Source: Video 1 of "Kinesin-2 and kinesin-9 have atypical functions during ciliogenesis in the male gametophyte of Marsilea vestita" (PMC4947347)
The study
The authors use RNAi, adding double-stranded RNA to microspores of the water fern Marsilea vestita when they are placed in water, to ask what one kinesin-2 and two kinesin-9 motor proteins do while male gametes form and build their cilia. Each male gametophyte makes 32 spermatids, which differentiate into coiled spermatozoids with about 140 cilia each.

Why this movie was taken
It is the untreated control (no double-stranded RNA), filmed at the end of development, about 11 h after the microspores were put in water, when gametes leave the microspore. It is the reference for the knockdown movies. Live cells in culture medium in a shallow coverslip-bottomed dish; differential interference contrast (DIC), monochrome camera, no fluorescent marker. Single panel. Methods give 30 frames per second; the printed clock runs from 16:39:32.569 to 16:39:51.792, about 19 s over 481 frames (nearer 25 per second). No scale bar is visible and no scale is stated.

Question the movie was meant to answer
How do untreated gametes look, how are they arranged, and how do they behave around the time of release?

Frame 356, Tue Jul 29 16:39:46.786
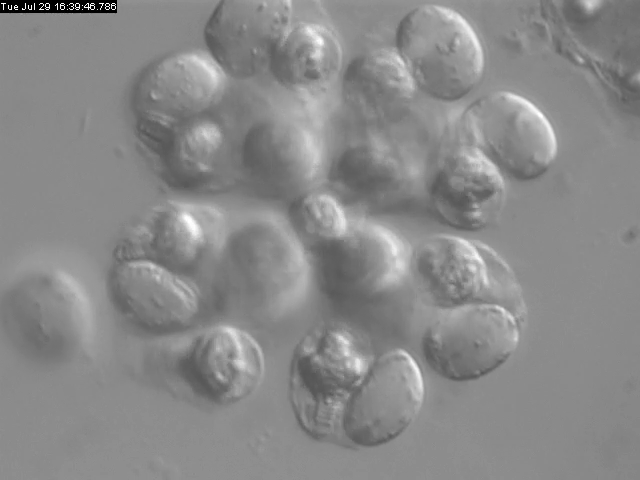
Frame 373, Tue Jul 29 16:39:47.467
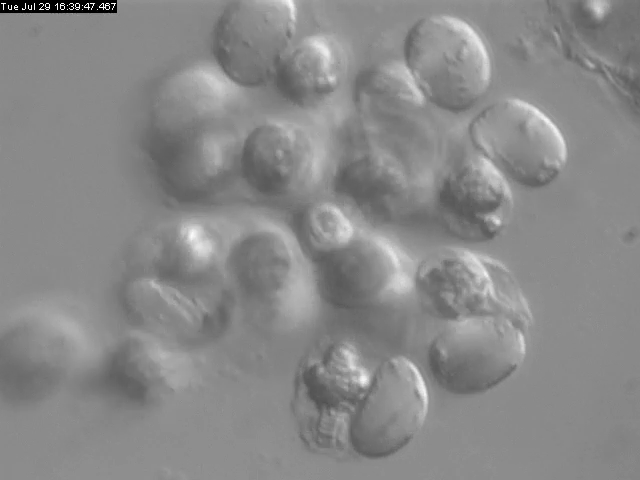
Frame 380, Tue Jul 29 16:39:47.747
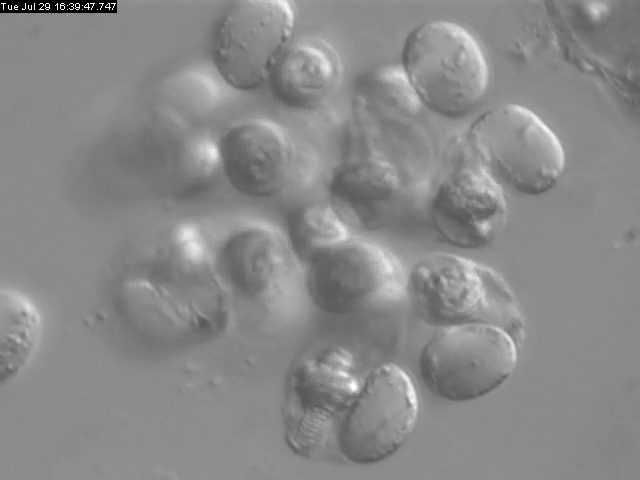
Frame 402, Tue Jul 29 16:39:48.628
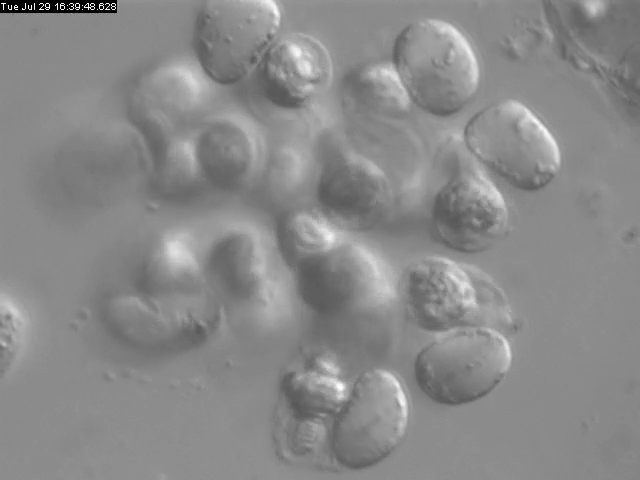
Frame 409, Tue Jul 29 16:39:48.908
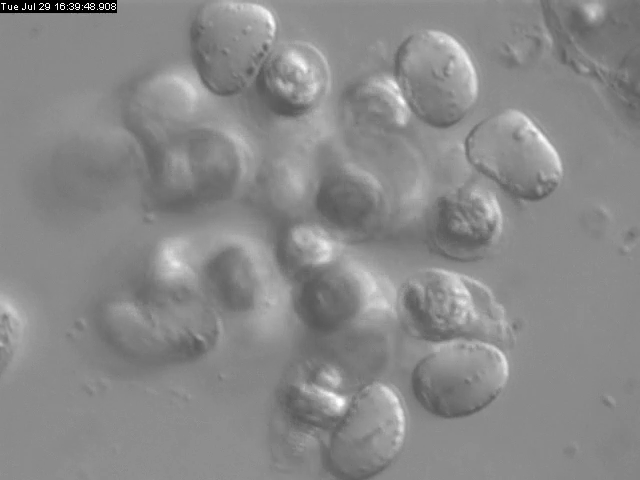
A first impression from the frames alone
A passive oval is shot out first, and its gamete leaves only about a second later. Seen: after frame 343 a smooth oval jumps by more than its own length within about 0.08 s and almost stops within a further 0.12 s. Its gamete shifts into the vacated space, edges out, and then travels quickly out of view by about frame 384. Inference: the abrupt start and stop fit release of stored elastic or osmotic strain, whereas the gamete's later travel fits swimming. Wall rupture and swimming thus look like two separable steps, which could help distinguish release failure from ciliary failure in knockdowns.

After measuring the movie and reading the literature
Leftover sac snaps off before fern sperm leaves
In one water-fern sperm cluster, a smooth sac beside a wriggling sperm slowly bulged, then jumped away by about its own length within two frames, and that sperm sped off about a second later; only two of five separations in the cluster looked like a jump, and in one the sperm left first.

What cannot be settled comes first: the cause needs immotile gametes, changed osmolarity and faster filming, and none of these movies supplies them. The only emergence movie from a knockdown has no oval-gamete pairs.

In the control cluster each visible gamete at the edge, coiled and always moving, sits beside a larger smooth oval that does not move by itself. The oval is probably leftover cytoplasm, but that is inference.

The reported event is real in one pair. In frame 344 the oval is in place, in 345 it is a smear, and by 346 it is about 115 pixels away, about one body length in 0.08 s; it settles over roughly a quarter second. The clock is regular and corner debris stays still and equally sharp. The gamete creeps into the gap in a thin round envelope and speeds off 1.08 s after the jump.

The jump has a build-up the first reader missed. The oval's outer edge creeps outward for over a second, then about six times faster in the last 0.3 s, while a clear wall bulges and the gamete's ridged coil extends into the bulge. That suits a wall strained until it tears. It equally suits a gamete pushing, since the gamete writhes throughout. The abrupt stop does not decide, because tiny bodies in water stop as soon as the force ends. Nor does speed: the oval outran its own gamete's later peak (about 57 against 39 pixels per frame), but another probable gamete covered about 80 pixels in one frame.

The sequence is not a rule. Of five separations followed, two were snap-like, one of them judged only by eye. Where the partner was clear, the oval went first in three of four and the gamete first in one. A further gamete was beating freely with its oval still attached at the end. The full snap-then-exit sequence was seen once.

The paper says gametes sit in a thin wall and spin, presumably to break free, and leave a vesicle-like structure. Figure 4 shows pairs and free gametes, with nothing between. The nearest case I opened is the moss antheridium, which bursts by stored pressure and whose sperm swim away later. What is left as new is the timing in a single pair.

Verdict: the movement is real, with length and exit time slightly overstated. A strained wall is a little more likely than a push by the gamete, but the movie cannot tell them apart, and independence of wall rupture from swimming is not shown.

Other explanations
1. The gamete itself, by ciliary beating or coil extension, bursts the wall and shoves the oval (about 40%). For: constant activity, coil extension against the oval at 339-344, the paper's own presumption that spinning frees the gamete, and a probable gamete moving about 80 px in a frame elsewhere. Against: pair A's gamete did not follow the oval at jump speed and its own later peak was 39 px/frame. Not excluded at 25 frames/s.
2. Purely osmotic or elastic burst with the gamete as passenger (about 8%). For: swelling before the snap. Against: the snap coincides with coil extension; no osmolarity test.
3. Camera artefact, stage movement or bulk flow (about 2%). Against: steady clock, still corner, local change.
4. Disturbance by neighbours may contribute to slower separations: the neighbouring pair shifts around 371-376 as gamete A leaves.

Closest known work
PMC11132054 (opened in passages), nearest: the moss antheridium bursts by stored hydrostatic/elastic energy and ejects the sperm mass; sperm rotate only seconds later and then swim away. Same: burst then delayed swimming in a seed-free plant. Differs: a multicellular jacket expelling many sperm, with mechanics tested, against one sperm cell separating from its oval. PMC4947347 (source, opened in passages): same movie, spinning proposed as the way out, vesicle left behind, no ejection. Left as new: only the single-pair timing (bulge, one-length jump, exit 1.08 s later). PMC9947651 (Marchantia) and PMC13338035 (Ceratopteris): not opened, search openings only, no release mechanics there. Older Marsilea sperm papers did not come up, so an earlier description cannot be excluded.

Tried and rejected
Dropped or repeated frames, stage shift and focus jump as cause. Whole-movie block-difference scan for ejections: useless, because every beating gamete exceeds the threshold. Automatic lower-bulge edge: noise, not used; the bulge is by eye. Recoil: the lower-left neighbour shifted about 2 px in each of frames 345 and 346 but also 1.9 px at 342, so not claimed. Kinesin-2 emergence as an immotile control: cells come out singly without pairs, so not a test. Oval speed as proof of stored strain: dropped, because a probable gamete at 424-425 is faster. That dark body belongs to another cell and is not counted as B's gamete. Upper-left separation (E) not counted for order, because its gamete partner is uncertain.

